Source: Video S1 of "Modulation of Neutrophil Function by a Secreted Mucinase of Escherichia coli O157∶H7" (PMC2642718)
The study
The authors take neutrophils from the blood of healthy human donors and test whether StcE, a protease secreted by the gut pathogen E. coli O157:H7 that cuts mucin-type glycoproteins, affects how these cells behave. They use active StcE, a proteolytically inactive point mutant (E435D) and control treatments.

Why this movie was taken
It is the control-protein condition in a set of six time-lapse movies (albumin, StcE or E435D, each with or without interleukin-8). Here neutrophils were plated on a fibrinogen-coated dish with human serum albumin (HSA), 12.5 µg/mL, for 30 min at 37°C before imaging, to control for added protein. No interleukin-8 and no chemoattractant gradient were given. Single panel, greyscale phase contrast, 20× objective, no fluorescent marker. One image every 15 s for 10 min (41 frames). No clock or scale bar is printed in the frames.

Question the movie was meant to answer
How do neutrophils given only the control protein look and behave on this surface over 10 min, including their shape, attachment and any movement?

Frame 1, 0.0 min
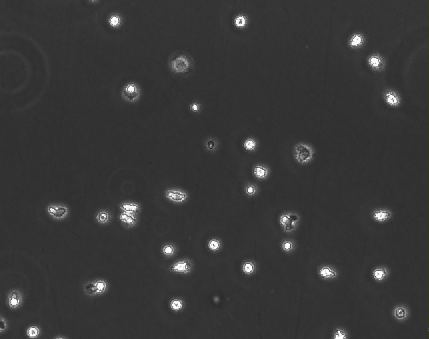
Human neutrophils are resting on a fibrinogen-coated dish, a ligand they normally grip through the β2 integrin Mac-1 (CD11b/CD18). In resting cells Mac-1 is largely inactive; activation strengthens the grip, and actin polymerization at one side with myosin contraction at the other turns a sphere into a crawling cell with a front and a rear. Neutrophils also carry a coat of bulky, negatively charged mucin-type glycoproteins such as CD43, which in other work limits close contact with surfaces. StcE cuts such proteins, so the study asks whether trimming the coat changes adhesion and migration. Albumin here gives the baseline for added protein, and without a gradient any crawling should have no imposed direction.

After 30 min on the surface the population is mixed. Most of the roughly 30 cells are compact and strongly refractile, so they are still thick and have probably made little contact with the fibrinogen. A minority are elongated or wedge-shaped, which suggests polarization, and a few are broad, flatter and granular, consistent with spreading, probably from mild activation during isolation or by the surface itself. Most cells sit alone, with a few touching. One frame cannot show which cells are firmly attached or moving.

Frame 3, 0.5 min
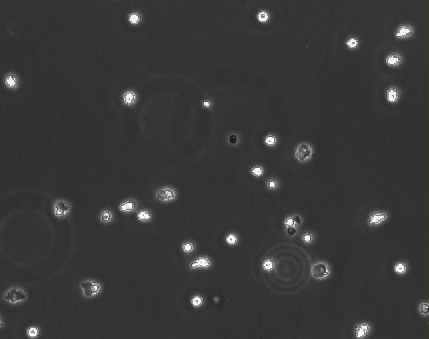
About half of these neutrophils have not gripped the fibrinogen. Compact, refractile cells slide the same way at nearly the same pace, about one and a half cell diameters in 30 s, and most stay round. The rest, including several flatter, irregular cells, hold position, as does a stuck speck, so this is not stage drift. Shared direction without a gradient points to slow flow of the medium carrying loose cells, not crawling.

The other half adheres, and some of it is active. An elongated cell and a wedge-shaped one broaden and turn granular while shifting slightly against the drift, consistent with actin-driven spreading on engaged integrin. Shape change and grip are separable: one elongated cell pushes out a lobe yet is carried along with the round cells, and one round cell stays put. A touching pair comes apart as one partner moves off.

One broad, pale cell vanished within 15 s, so my earlier reading of such cells as spread was wrong for that one; it was probably loosely held or floating.

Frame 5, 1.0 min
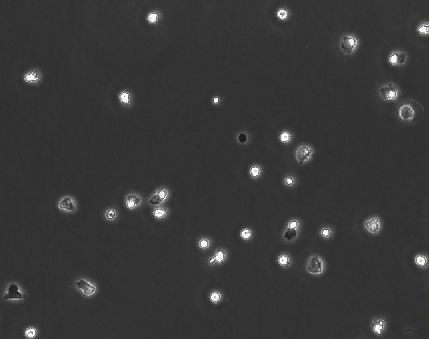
More of these neutrophils are taking hold of the fibrinogen, and they go from round to spread in about 15 to 30 s. At the edge of the field, one compact cell keeps its place against the drift, then flattens into a broad, granular disc. Two neighbours keep a thick, refractile body and push out thin, phase-dark sheets in opposite directions. One of them had been sliding with the flow and slowed almost to a stop before its sheet appeared, so a loose cell can be caught. The sheets look like lamellae built by actin polymerization, with Mac-1 probably gripping beneath them, though neither is labelled. With no shared direction, they fit self-activation without a gradient.

Spread cells keep remodelling: an elongated one rounds into a disc while edging against the flow, another gathers into a bright body with a dark skirt, and one becomes a thin, dark triangle.

About half the cells still drift together. A drifting cell narrows one lobe into a thin process, so shape change again occurs without firm grip. Another round cell stays put without spreading, so adhesion can also come without flattening.

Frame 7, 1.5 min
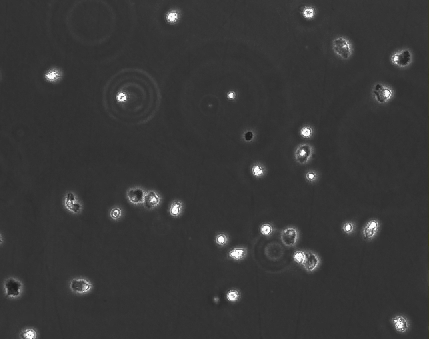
Some of the attached neutrophils now appear to be crawling rather than only changing shape. The two neighbours with opposed dark sheets enlarge them, and each shifts a little toward its own sheet, as expected if actin protrusion leads and the thick body follows. Another spread cell moves about half a diameter against the drift and meets a neighbour, while the round partner it had been touching is carried off. Flow cannot explain movement in opposing directions, and the mix of directions fits random movement without a gradient. One cell with a bright body over a dark sheet flattens into a granular disc, whereas another disc draws in to a narrow, brighter oval, so spreading is reversible here, probably through myosin contraction.

Many round cells still drift together. One slides up against a spread cell at almost full pace, a chance collision that may hold it. The drifting cell with the thin process has pulled it back in, so protrusion alone did not anchor it.

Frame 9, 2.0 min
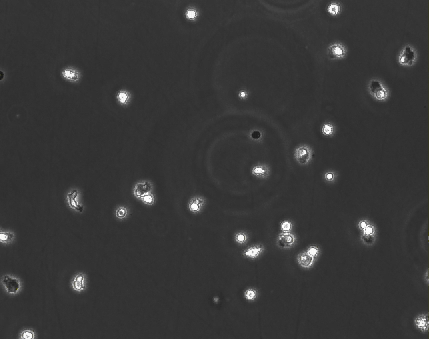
The attached neutrophils keep reversing between spreading and retracting, and some reverse within 15 to 30 s. A broad granular cell gathers into a thick, refractile one without being swept away, so a cell can lose its spread shape and still hold the fibrinogen. Myosin contraction probably drives this. Another cell flattens to a disc, then narrows to a bright oval. An elongated cell draws up its body and puts out a new dark sheet to one side. The two neighbours keep their dark sheets but swing or lengthen them, so each front persists while reorienting, as expected for self-polarized cells without a gradient.

A compact cell that had held against the drift elongates and develops a granular skirt, probably the start of spreading.

Contact with a spread cell did not capture the round cell I thought it might: that cell paused, then slid around its neighbour's edge. Another round cell passes along a spread cell with little slowing. Loose cells otherwise drift at an unchanged pace, though one small cell lags, perhaps weakly tethered.

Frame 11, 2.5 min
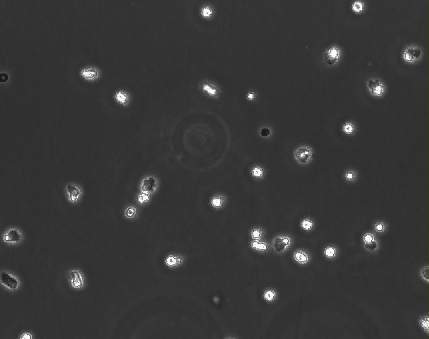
The attached neutrophils keep crawling in different directions, and one loose cell is now being caught. The elongated drifter that pushed out a lobe by 0.5 min and then pulled it in drops to about a third of the drift pace, though still refractile and bilobed, probably as Mac-1 begins to hold fibrinogen. A round drifter catches up and touches it.

Beside this pair, one spread cell extends a dark sheet against the drift and moves that way while its round partner is carried off. Another shifts about half a diameter toward its sheet as a small round cell leaves it. These departures suggest that cell-cell grip is weak and that traction comes from the fibrinogen below.

Fronts also turn over. One of the two neighbours with persistent sheets broadens, while the other shortens its sheet and gathers into a granular body. A compact cell nearby puts out a new sheet and edges toward it. The central cell that had elongated with a granular skirt rounds up but stays put, so what I called the start of spreading was not sustained.

Two neutrophils newly come into focus, probably from the medium above. Both cover much more ground in 15 s than the surface drifters, as expected where flow is faster away from the dish. Another elongated cell drifts at full pace, so polarity alone does not anchor it.

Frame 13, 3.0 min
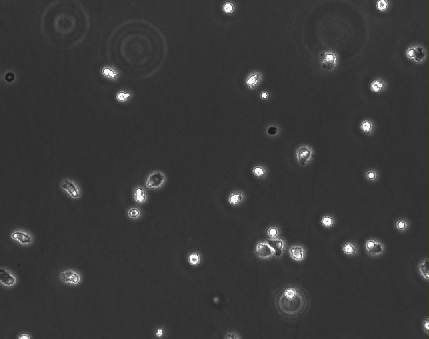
A drifting neutrophil has been caught and spreads, and a crawling one meets it. The bilobed cell that slowed by 2.5 min stops and flattens into a granular disc within about 30 s, so arrest comes before spreading, consistent with integrin grip followed by actin-driven flattening. The spread cell that had been moving against the drift beside it extends a point toward it, and the two press together along a shared border. Attached cells thus tolerate contact. With no sign of a gradient, this looks like a chance meeting; the loose round cell beside them drifts on past.

Elsewhere, a compact body shifts into its dark sheet, while spread cells move with, against and across the flow. The cell moving with it goes at about half the drifters' pace, so flow may assist it. Another spread cell gathers into a compact body without losing its place, and a stationary round cell pushes out a small point.

The faster elongated cell has slowed to the surface drifters' pace, supporting the idea that it settled from above. It still slides, so reaching the fibrinogen does not bring immediate capture.

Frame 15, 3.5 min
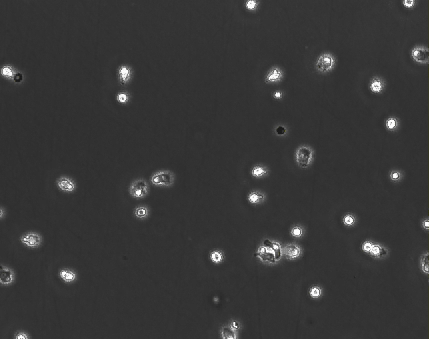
Crawling neutrophils are staying together after meeting. The pair that met keeps its shared border and becomes more compact, with dark lobes at its outer edge, so both cells are still protruding. A spread neighbour moves about a third of a diameter against the drift, flattens its near side and touches them, making a group of three. In other work clustered neutrophils attract more through LTB4, but one arrival over so short a distance could still be chance.

One loose cell may be catching hold. It covers less than half the distance in the second 15 s that it did in the first, while growing a granular skirt, probably an early Mac-1 grip. Two other drifters change shape without slowing much, and another has just run into a spread cell.

Attached cells keep remodelling in place: one thick body flattens almost completely into a dark, granular oval, one compact cell becomes a disc, and another disc gathers up.

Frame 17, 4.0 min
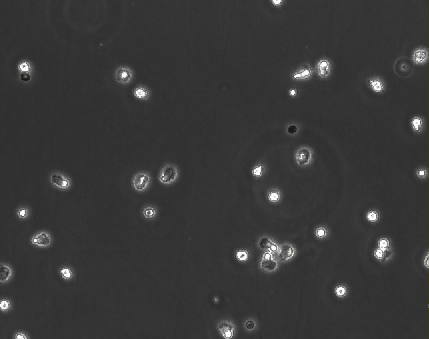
One loose neutrophil has taken firm hold while another lets go. The cell that was slowing at 3.5 min stops completely and widens a pale, granular skirt around its bright body, consistent with Mac-1 grip followed by actin-driven spreading. Right beside it, a round cell that had kept its place since early in the movie elongates slightly and is carried off at nearly full drift pace. The two share the same flow, so the difference probably lies in how strongly each holds.

The clustered neutrophils turn their fronts away from each other. The two that met first separate into distinct polarized cells: their refractile bodies stay together at the centre while phase-dark sheets point outward in roughly opposite directions. Contact probably suppresses protrusion where they touch, leaving actin to build at the free edges, though their earlier outward lobes may simply have persisted. They still touch but look ready to part. The third cell edges further toward them, against the drift, which leaves LTB4 attraction possible but unproven.

Other attached cells crawl with a dark front and bright rear: one moves upstream, while a wedge-shaped one moves steadily downstream at about half the drifters' pace. Two neighbours shift across the flow. Another drifter elongates without slowing, and a round cell slides around a spread cell's edge, still touching it.

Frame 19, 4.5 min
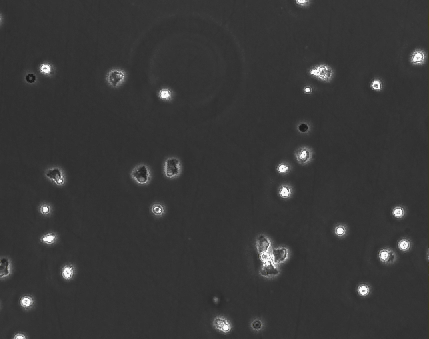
The neutrophils' hold on fibrinogen is changing in both directions. The cell caught by 4.0 min flattens fully into a dark, granular disc and then moves nearly half a diameter upstream, so a drifter has become a crawler within about a minute. A central compact cell that had kept its place against the flow instead lets go and slides downstream at drift pace or faster, so holding still without spreading does not mean lasting grip.

Passing cells also run into attached ones. A round drifter reaches the group of three at the usual pace and wedges at the bright centre among their refractile bodies, while dark sheets still spread outward on three sides. The current carried it there, so its arrival needs no LTB4. Farther downstream, an elongated drifter runs onto a granular cell and their outlines merge into a wedge; whether it is held cannot be told yet. Another round cell slips free of its spread neighbour.

Isolated cells keep crawling without a shared direction. One leads upstream with a broad dark front and a narrow bright rear. Two neighbours thin into dark, angular sheets and shift across the flow. The downstream-moving wedge gathers up, while another cell rounds without losing its place, so contraction need not mean detachment.

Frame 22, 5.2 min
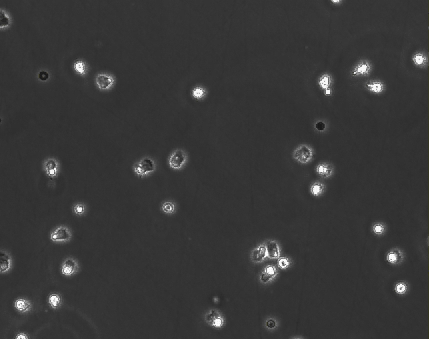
Attached neutrophils delay the passing cells but do not keep them. The round cell lodged in the cluster goes at about half drift pace and works through to its downstream edge within 45 s, still touching. Farther downstream, the elongated drifter slides across the granular cell and pulls clear. Flow overcomes these contacts, probably because cell-cell adhesion is weak. The central cell that let go also brushes the edge of a spread disc and passes it, then slows and grows a granular skirt beyond it, perhaps starting to grip again.

The cluster itself is rearranging: the late-arriving cell now lies along a straight border beside one of the first pair, while the other of that pair draws away with its dark front outward and its bright body behind, so cells change neighbours and re-polarize while in contact.

Single cells still crawl without a shared direction. The recently caught cell moves steadily upstream, another points a dark front upstream of its bright rear, and the two neighbours shift together across the flow. The downstream-moving wedge re-forms its sheet, so its rounding was a pause. A compact, attached cell also opens a sheet, and a stationary one grows a thin upstream process.

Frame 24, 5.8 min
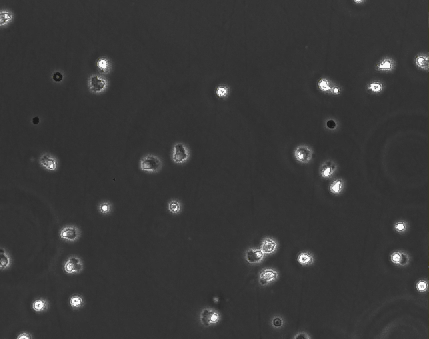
A neutrophil that had let go takes hold again. The compact cell released by 4.5 min comes to rest about five diameters downstream, then opens a dark sheet on its downstream side while its bright body stays put. Release is therefore reversible, and fibrinogen grip, probably through Mac-1, can be remade within about a minute.

The neutrophil cluster is breaking up while its members stay attached. The side-by-side pair reduce their straight border to a narrow contact as their bodies shift apart. The other cell, now clear of them, flattens from a bright-bodied polarized shape into a granular one. The round cell leaves their downstream edge and is at once carried at the usual drift pace, so its delay involved no lasting grip.

Another round cell brushes past a granular neighbour while that neighbour moves about a third of a diameter upstream, so the two are driven differently: one by flow, the other probably by actin and traction on the fibrinogen. One cell still advances upstream behind a dark front, and two neighbours keep shifting obliquely.

The stationary cell pulls in its thin upstream process without moving, so that protrusion was exploratory. A small body slides past another cell's edge at its usual slow pace, with no sign that it is held.

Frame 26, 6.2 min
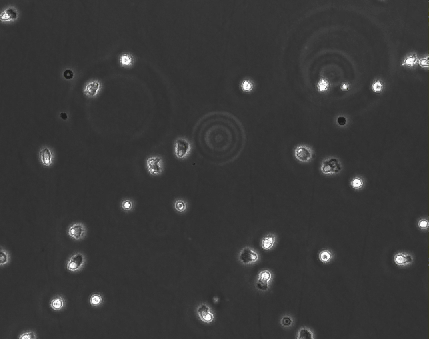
The neutrophil cluster has now dispersed into separate crawling cells. One of the side-by-side pair moves upstream with a broad dark front away from its former partner, opening a clear gap, while that partner draws up into a brighter, more compact body. The third, broad and granular at 5.8 min, re-polarizes into a bright body with a dark sheet directed away from the pair. Since they separated rather than gathered, LTB4 attraction looks less likely here.

Contacts with drifters also end. The neutrophil that re-attached by 5.8 min flattens into a broad, granular shape as its round partner is carried off at drift pace, so its second hold has become firm and spread. Another narrows and shifts upstream as its partner leaves. Both keep their grip, probably on fibrinogen through Mac-1.

The small body clears the stationary cell it was passing and goes on at about half the drifters' pace. Being small, it probably sits in slower flow near the dish. A round, ringed cell creeps downstream at about a third of drift pace, perhaps weakly held.

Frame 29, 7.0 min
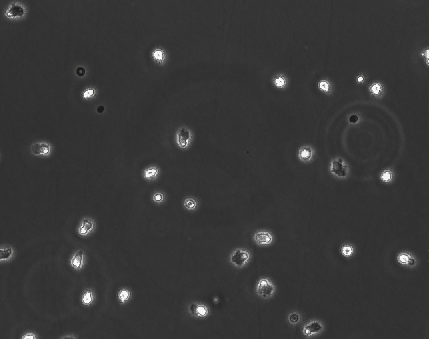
The former cluster's neutrophils keep dispersing as independently polarized cells. One crawls on upstream about half a diameter. The third fans out its dark sheet and its body follows, away from the other two. The compact partner rounds, then flattens into a granular oval by 7.0 min. With gaps still widening, there is no sign of regrouping.

Elsewhere, spreading and contraction run side by side. Two broad granular cells gather into small, refractile bodies within 15 to 30 s, and a disc rounds up; none is swept away, so some grip persists. An upright oval cell gathers, then puts a new sheet upstream of its bright rear, probably as actin polymerization builds a fresh front. Another moves half a diameter across the flow.

Loose cells show partial activation. Two drifters become pointed or grow a bump without slowing. Another travels at about half pace while it elongates, then rounds and resumes normal drift, consistent with a brief, weak hold on fibrinogen. The small body keeps its half-speed pace, which fits slower flow near the dish.

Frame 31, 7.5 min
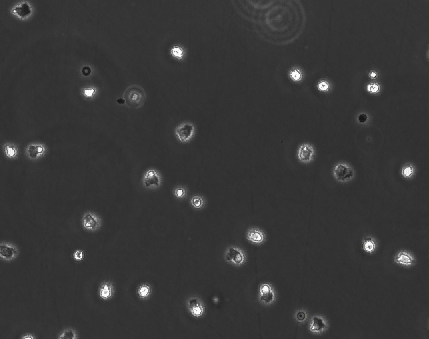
The two attached neutrophils that gathered up by 7.0 min flatten again, so their contraction was one phase of a cycle on fibrinogen rather than the start of detachment. One turns from a refractile body into a granular disc within 15 s without moving. The other flattens, then polarizes with a bright rear and a dark front across the flow, consistent with renewed actin polymerization. A third does the opposite, shrinking from a tapered shape to a small, bright body in 15 s and holding its place, probably through myosin contraction.

The former cluster no longer simply disperses, so "gaps still widening" now holds only for the third cell, which crawls away behind its dark sheet. The other two both shift upstream, with their spacing almost unchanged. Another cell swings its front about a quarter turn, and others crawl upstream, downstream and across the flow, as expected without a gradient.

Loose cells keep their drift pace; one more hazy cell nears focus, probably settling from above. Ringed cells still creep.

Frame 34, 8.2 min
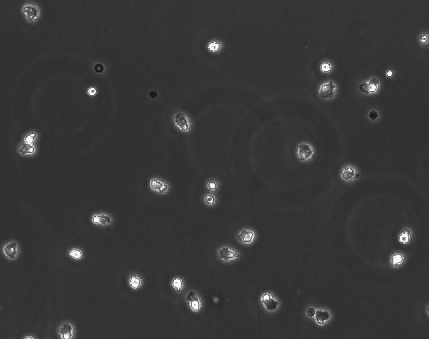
The attached neutrophils keep switching between compact and spread states, including one that has been attached for most of the movie. This cell flattened at about 1 min, crept a few diameters across the flow, then stayed rounded in one place for over two minutes while drifters passed; it now widens a pale skirt and within 45 s becomes a granular disc again, consistent with renewed actin-driven spreading on fibrinogen. A long compact phase therefore need not mean a weakening hold. Nearby, a compact cell opens a dark sheet upstream of its bright body while its small round companion drifts off. Another gathers up, then is flat again 15 s later, whereas a granular upstream crawler contracts into a bright body yet keeps advancing, so contraction can accompany movement.

Crawling still has no shared direction. The two former cluster partners continue upstream at nearly constant spacing, the third moves away, and other cells go across or with the flow. One attached cell moves upstream as a drifter collides with it, slows and is deflected around its edge, still touching.

The hazy cell probably settles further: a matching cell appears progressively downstream, covering less distance each 15 s as it sharpens, as expected in slower flow near the dish.

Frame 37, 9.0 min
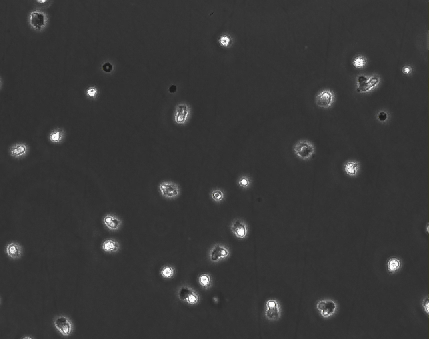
Neutrophils both gain and lose hold on the fibrinogen. A compact cell that had drifted at full pace for more than two minutes covers less ground each 15 s and then stops without flattening, probably a strengthening Mac-1 hold. The neutrophil that shrank to a small, bright body by 7.5 min does the reverse: it had kept its place while compact, but now slides away and reaches full drift pace. Loss of its spread contact area probably left it too weakly held to resist the flow.

Two contacts end as flow drives the loose cells while attached ones steer themselves. The drifter that had collided with a granular crawler slips off downstream while the crawler shifts upstream. Another drifter brushes the dark front of a cell moving obliquely upstream and clears it, and that cell keeps advancing as its front swings, so the contact did not halt it.

The two former cluster partners no longer keep a constant spacing: one still leads straight upstream, while the other turns its front obliquely and the gap widens. The third moves across the flow. With no gradient, such independent turning is probably random reorientation of actin polymerization. A central disc briefly forms a dark front, then flattens again without travelling.

A small phase-dark body, perhaps a dead cell or ghost, drifts onto a neutrophil's edge until they overlap; engulfment cannot be judged.

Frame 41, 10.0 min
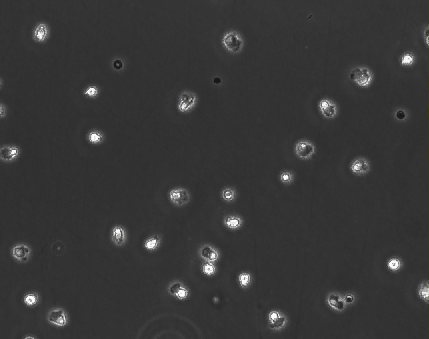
Fewer neutrophils are now carried by the flow, and the attached ones still spread, contract and crawl on fibrinogen without a shared direction. The drifter that stopped by 9.0 min becomes a broad granular disc, its outline more than doubling in area within about 30 s, so a firm hold can precede actin-driven spreading. A second cell spreads more gradually, and a third only pushes out a point. One crawler advances half a diameter upstream; its dark front splits into two lobes, then becomes one again, consistent with competing protrusions. Others move across or with the flow.

A round drifter reaches a crawler's bright rear without slowing. The small dark-centred body that had overlapped a neutrophil crosses it, ring still visible, and comes out on the far side, so it was not engulfed. Defocused objects pass overhead, so material, probably including cells, remains suspended.

With albumin alone, then, neutrophils show partial, reversible adhesion and self-started, undirected crawling. The comparison with StcE must separate that motility from passive drift.

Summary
Neutrophils hold fibrinogen, normally through Mac-1, and crawl by building actin at a front while myosin contracts the rear. Only part of this population does so. At 0.0 min most cells are compact. By 0.5 min about half slide together at one pace, carried by slow flow, while the others stay put.

From 1.0 min attached cells extend dark sheets, and from 1.5 min some crawl upstream, across or with the flow, about one round-cell diameter per minute; drifters cover about three. They switch between spread and compact within 15 to 30 s, usually without losing their grip. Three cells meet between 3.0 and 3.5 min, turn their fronts outward by 4.0 to 4.5 min and separate by 6.2 min. Contacts with drifters are brief.

Attachment is reversible. Drifters stop and then spread (2.5 to 3.0, 3.5 to 4.5 and 9.0 to 9.5 min), while cells that had held their place let go near 3.8, 4.3 and 8.5 min; one of these re-attaches by 5.8 min. Overall the carried share falls by about half, although drift changes which cells are in view. Integrins, actin and myosin are inferred, not labelled.

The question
With albumin alone, neutrophils are a mixed population: round, loosely held cells; cells attached without spreading; and spread or polarized cells, some crawling by short steps without a shared direction. Shape and behaviour are answered clearly (0.0, 2.0, 4.5, 7.0 and 10.0 min).

Attachment and migration are answered only partly. Flow carries many cells, so displacement alone is not motility; upstream or cross-flow movement behind a dark front is the strongest evidence of crawling (1.5, 4.5, 6.2 to 8.2 min). Of 20 attached cells followed, nine ended upstream and nine downstream, so no directional bias is evident, though a mild one could be missed. One movie gives the baseline but cannot show any effect of StcE. The matching StcE and E435D movies show almost no shared drift, so raw displacement cannot be compared between dishes.

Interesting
1. Clustered neutrophils point their fronts outward, then part (3.0 to 6.2 min). Contact may suppress protrusion locally. The sequence is clear, but the mechanism is uncertain, with one cluster and earlier outward lobes. Tracking many collisions with a Rac or actin reporter would test it.

2. A central neutrophil keeps nearly the same place throughout, as a disc at 0.0 min, compact at 7.0 min and a disc again at 10.0 min. Spreading may therefore cycle without producing travel, perhaps because no stable front forms. I am fairly sure of the behaviour. Footprint imaging (TIRF or interference reflection), with Mac-1 blockade or myosin inhibition, would test the cause.

3. Compact cells have different fates under the same flow: one re-spreads in place (8.2 min), another is carried off about a minute after shrinking (8.5 min), and a third lets go, travels about five diameters and grips again (4.3 to 5.8 min). Grip may depend on how much Mac-1 is engaged under the cell, which phase contrast cannot show. The events are clear; their cause is not. Imaging active Mac-1 at the cell base under controlled flow would test it.

